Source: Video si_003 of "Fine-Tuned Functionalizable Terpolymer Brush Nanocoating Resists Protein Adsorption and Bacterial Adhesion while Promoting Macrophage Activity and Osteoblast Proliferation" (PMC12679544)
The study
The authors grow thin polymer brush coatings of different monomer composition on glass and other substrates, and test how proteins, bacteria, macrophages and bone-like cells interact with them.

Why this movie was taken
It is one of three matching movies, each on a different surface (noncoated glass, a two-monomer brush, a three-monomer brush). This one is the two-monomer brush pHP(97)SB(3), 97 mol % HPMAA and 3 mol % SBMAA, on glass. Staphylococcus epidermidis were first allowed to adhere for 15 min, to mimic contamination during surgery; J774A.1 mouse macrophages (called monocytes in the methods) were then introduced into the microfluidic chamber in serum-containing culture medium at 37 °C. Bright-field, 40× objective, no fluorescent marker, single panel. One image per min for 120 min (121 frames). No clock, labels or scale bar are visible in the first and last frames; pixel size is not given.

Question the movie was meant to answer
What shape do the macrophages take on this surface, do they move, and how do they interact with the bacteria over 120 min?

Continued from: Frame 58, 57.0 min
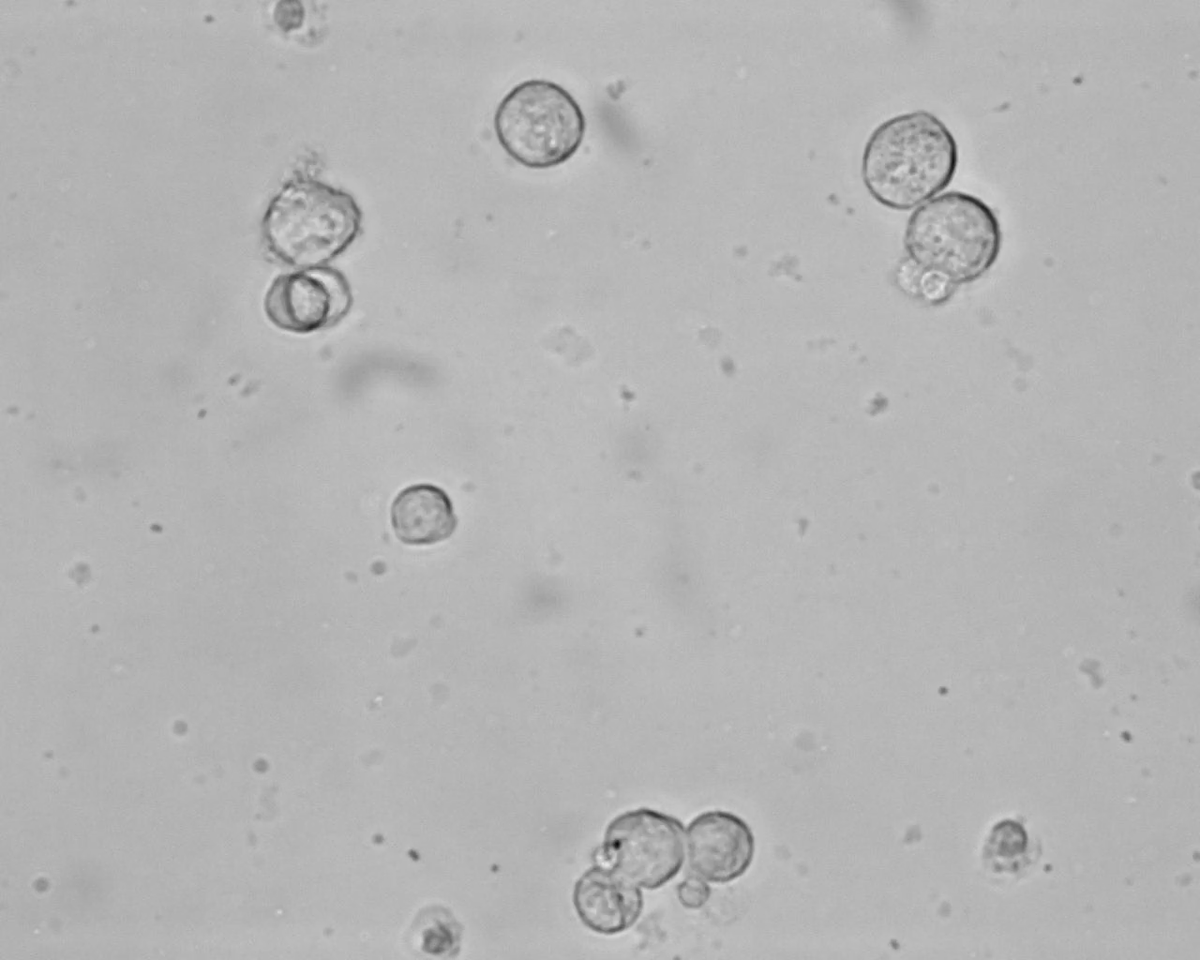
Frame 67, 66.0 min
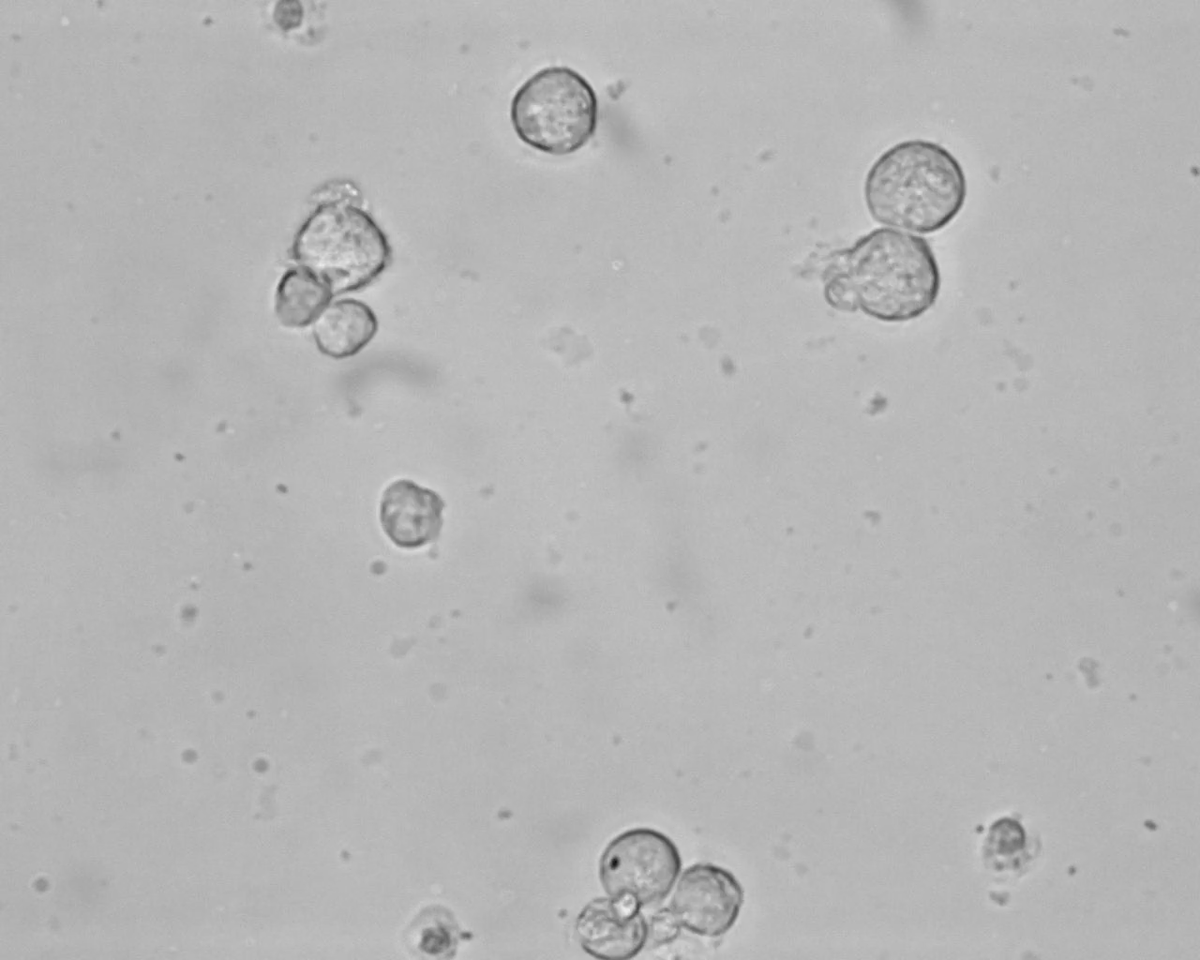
The macrophages wander without migrating. The lone and upper central cells shift back and forth by up to about half a diameter, ending near where they began, as expected of loosely held cells jostling or rolling rather than crawling on stable adhesions. The small pair unstacks by 60 min, then one cell tucks against the large cell, which becomes angular and wedge-shaped by 66 min. The lone cell turns knobby at the same time, probably through cortical contraction or blebbing; neither spreads.

The far pair's lower cell swings beneath its neighbour, fastest after 64 min, and its vesicle-bearing side becomes a broad lobe. Bleb-like membrane now looks as likely as attached cargo.

In the trio, the pale body slides away to the junction with the lower cell, while the dark speck stays with the middle cell. It is lost at 60 to 61 min, then from 62 to 66 min sits steadily inside the outline, about three-quarters of the way from centre to edge. At roughly 3 by 2 µm it would suit a pair or small cluster of staphylococci. Holding one place in a cell that is otherwise turning little strengthens capture, though depth and identity remain unproven. The third cell's companion loses its round outline, perhaps collapsing.

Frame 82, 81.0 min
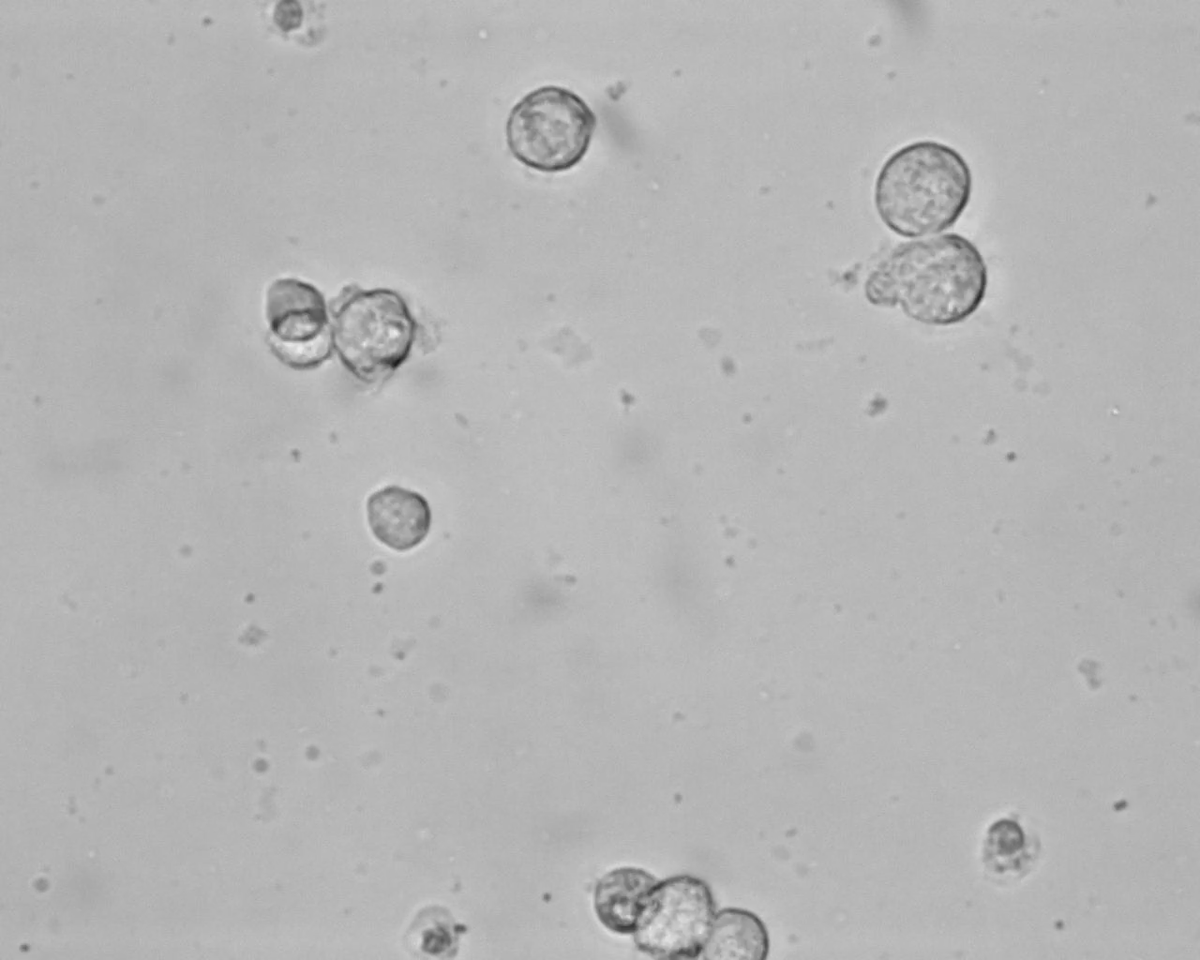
The macrophages keep shape-shifting and climbing over one another, still without spreading, and two of them touch particles without keeping them. A small dark speck, probably a bacterium or debris, drifts up to the lone cell, lies against it at 76 to 78 min and is free by 80 min. A clump of specks comes up against the round vesicle on the far pair's lower cell at 76 min and moves off within a minute. Neither cell extends a visible cup.

The small pair overlaps at 67 to 72 min, almost exactly at 70, lies side by side at 73 to 76 min and stacks again from 77 to 81 min, so neighbours still outcompete the brush as a foothold. The large cell travels about one diameter with its granular lobe turning round it and is angular and folded by 81 min, probably another cycle of cortical ruffling. The far pair's lower cell tapers smoothly into its vesicle-tipped side, which favours a blunt protrusion with material attached.

The trio lines up after 76 min. The middle cell's dark speck stays inside the outline to 71 min, fades at 72 and shows again at 73 to 74 min; it is lost as the cell rises over its neighbours and leaves focus. That is the strongest sign of particle capture so far, though not proof. The pale body lies within the lower cell's outline from 70 min, by uptake or overlap.

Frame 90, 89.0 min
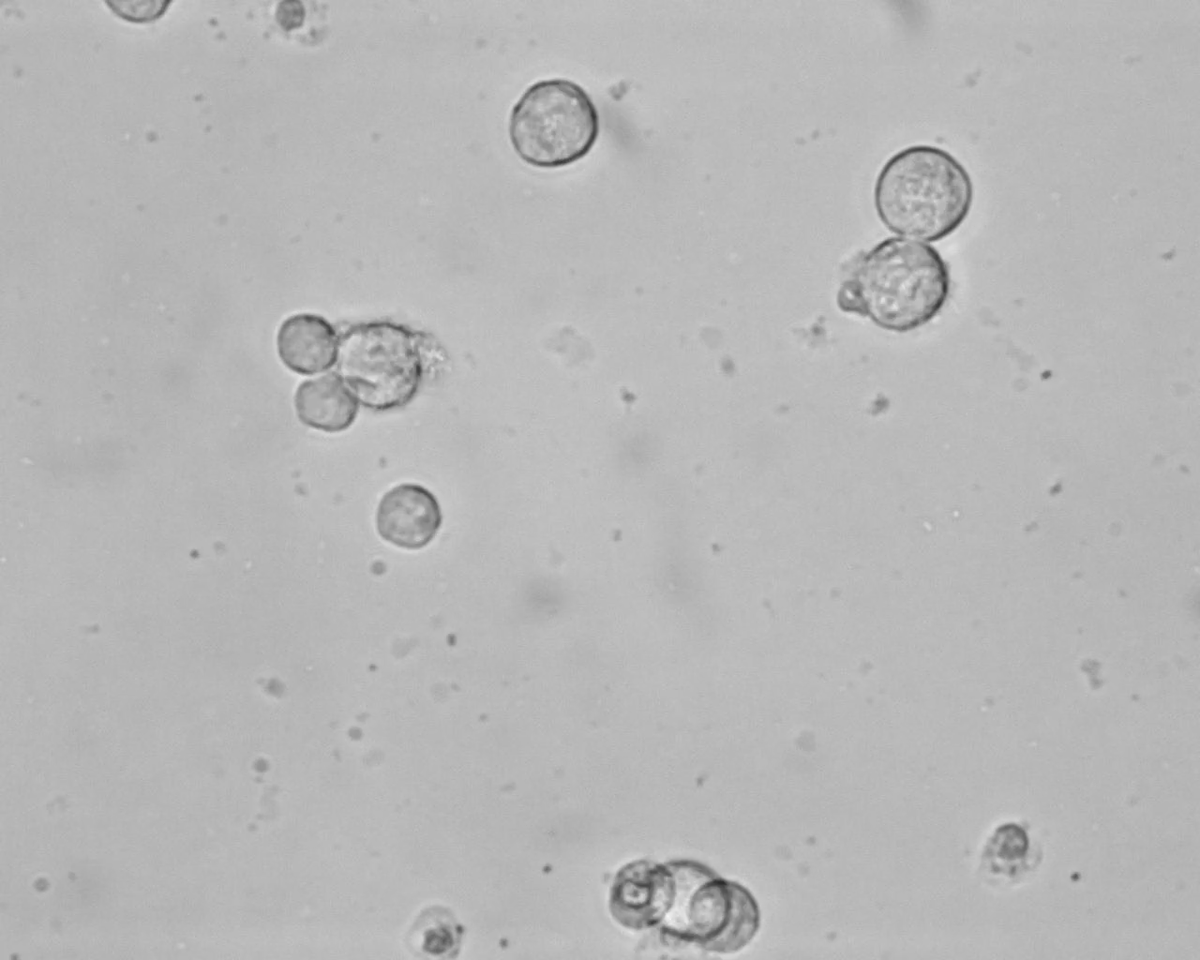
The macrophages return to spheres over this interval, so their latest reshaping again earned no foothold on the brush. The upper central cell loses its point and the lone cell its angular outline by about 84 min. The large cell's folds smooth by 85 min, but its margin is rough again by 88 min, probably renewed cortical ruffling. The small pair unstacks within a minute, and by 89 min both cells sit against the large one: contacts change partners without spreading.

In the far pair, the lower cell's taper relaxes while the round vesicle at its tip persists, so by 85 min it stands out as a small necked knob. Rounding of the cell body, with some turning, explains this better than retraction of the whole lobe. The clump of specks lies close to this vesicle at 80 to 81 min and has drifted clear by 89 min, uncollected.

The trio bunches at 84 to 85 min, then its end cells overlap the paler middle one. One end cell still shows the pale body inside its outline, strengthening possible uptake without excluding overlap. At roughly a third of the cell's width, it is too large for a single staphylococcus and is probably a cell fragment.

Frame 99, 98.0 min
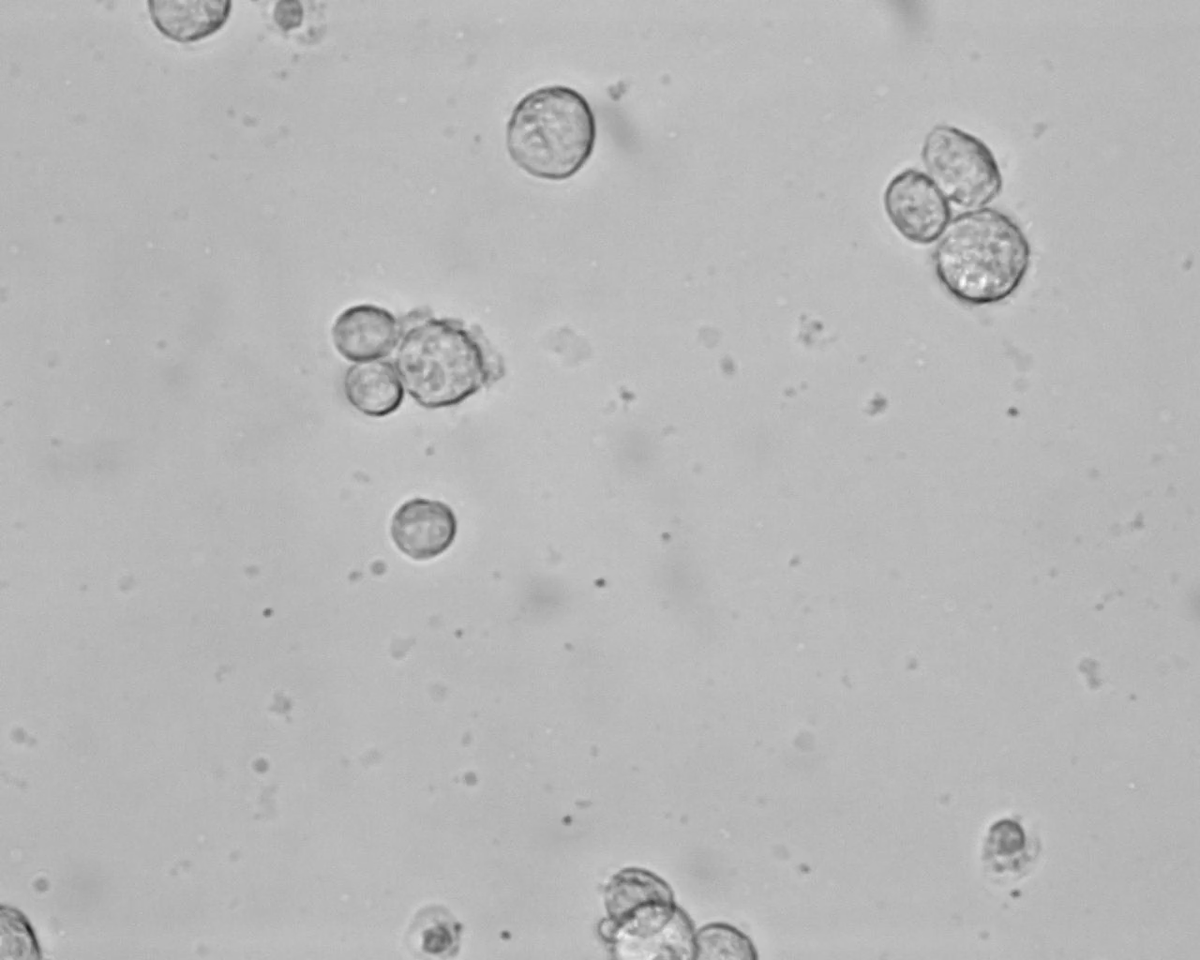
The upper macrophage of the far pair divides. It stays round at 92 min, is elongated with a shallow waist by 94 min, furrows deeply through 95 to 96 min, and by 97 min is two smaller cells lying side by side. A single outline pinching inward, without the crossing outlines of the stacked pairs, fits cytokinesis rather than unstacking. In other animal cells, anaphase elongation precedes an actomyosin ring that constricts the middle; this probably happens here. Animal cells actively round up as they enter mitosis (PMC3763371), but this cell was already near-spherical, as are its non-dividing neighbours, so shape alone cannot tell mitotic rounding from weak adhesion. Division also shows that a barely anchored cell on this brush can remain viable and proliferate.

Its neighbour's knob swings round the margin and by 98 min is no longer distinct; a bright patch within the outline suggests it now lies over or under the cell. The clump of specks that met this cell stops moving from about 90 min, so it has probably settled on the brush.

In the trio, the pale body is no longer clear inside the end cell, while a similar small body sits outside near its junction with the middle cell. This weakens the uptake I favoured at 89 min.

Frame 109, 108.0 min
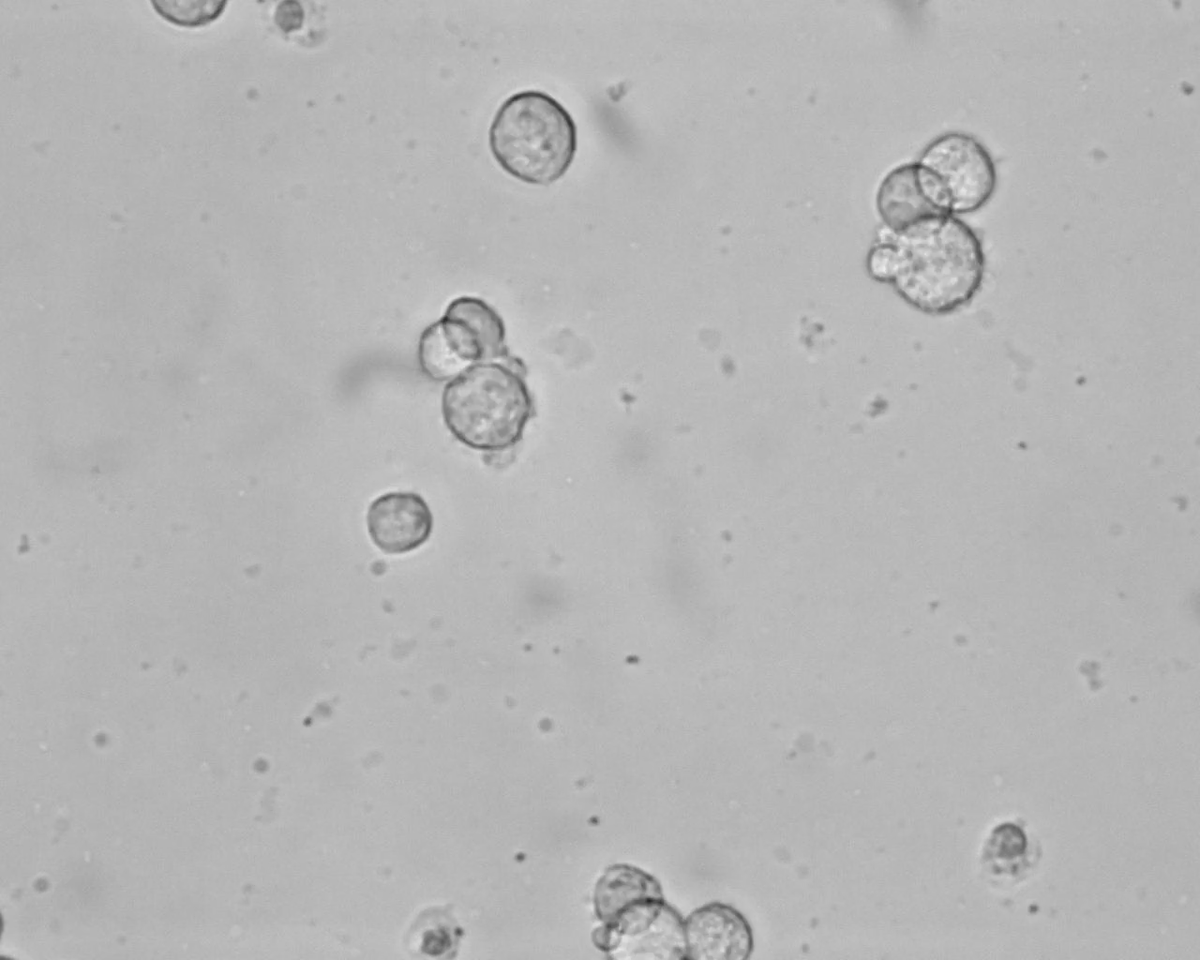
The macrophages mount their strongest burst of cortical activity, but it still fails to become spreading. In the trio, the upper cell turns ragged by 103 min, throws out a spiky, fan-like fringe at 105 to 106 min, narrows to a point at 107 min and is nearly round again by 108 min. Probably actin pushed out ruffles that found no anchorage and were pulled back. The small body stays outside at its junction with the middle cell, so uptake remains unsupported.

The daughter cells, still oval just after cleavage, round up and stay in contact, and neither flattens. At 101 min they and their larger neighbour pile up, with their outlines crossing. The pile partly comes apart, but one daughter still overlaps its sister through 108 min, so the new cells too find neighbours before they find the surface. The neighbour's necked knob reappears from 103 min. It was therefore probably hidden at 98 min, although a new bleb is possible.

The small pair and large cell turn together by about a quarter-turn, carrying the granular fringe round, as expected of a cohesive cluster weakly held to the brush. Most of the large cell's margin smooths, while the pair overlaps again.

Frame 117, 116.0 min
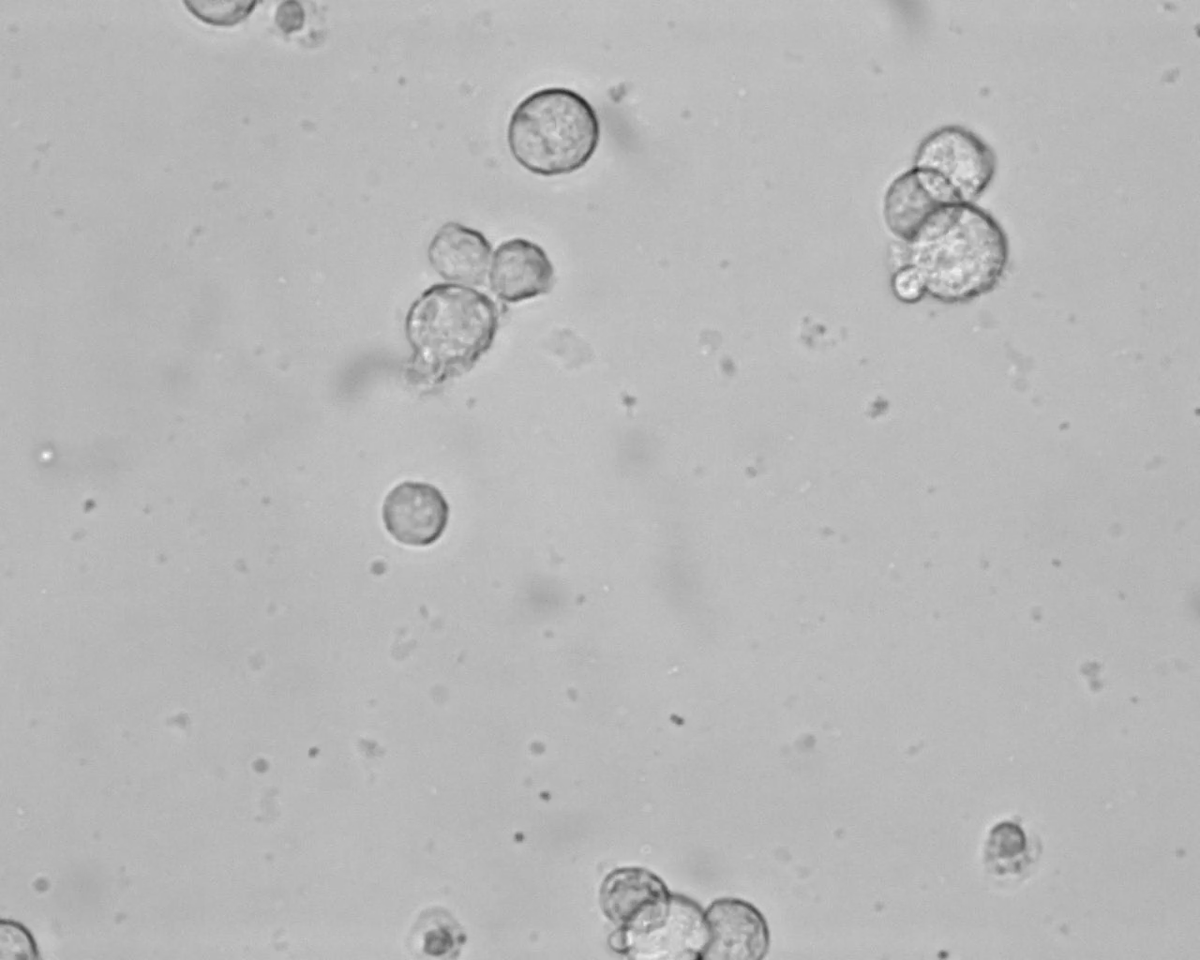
The large macrophage and its small pair move together by about one large-cell diameter, mostly before 111 min, while the shrunken bodies stay put. Most other macrophages shift only slightly, in a different direction, so drift alone cannot explain the cluster's path; rolling or weak crawling may contribute. The pair unstacks by 110 min, and both cells turn angular by 115 to 116 min. The granular fringe trails behind the cluster, fans out from 111 min, and by 115 to 116 min the large cell tapers into it. This shared deformation again favours living membrane, such as ruffles or a retracting tail, over simple attached debris, although debris may cling to it. No flat lamella follows.

The trio's upper cell stays ragged until about 111 min, briefly becomes lobed at 115 min, then rounds up; its small companion body remains outside. The two daughter cells stay overlapped and still do not flatten, while their neighbour's knob becomes a bead-like body on a narrow contact, fitting a bleb or attached vesicle. The clump of specks that settled near the far pair stays in place, but no macrophage returns to it.

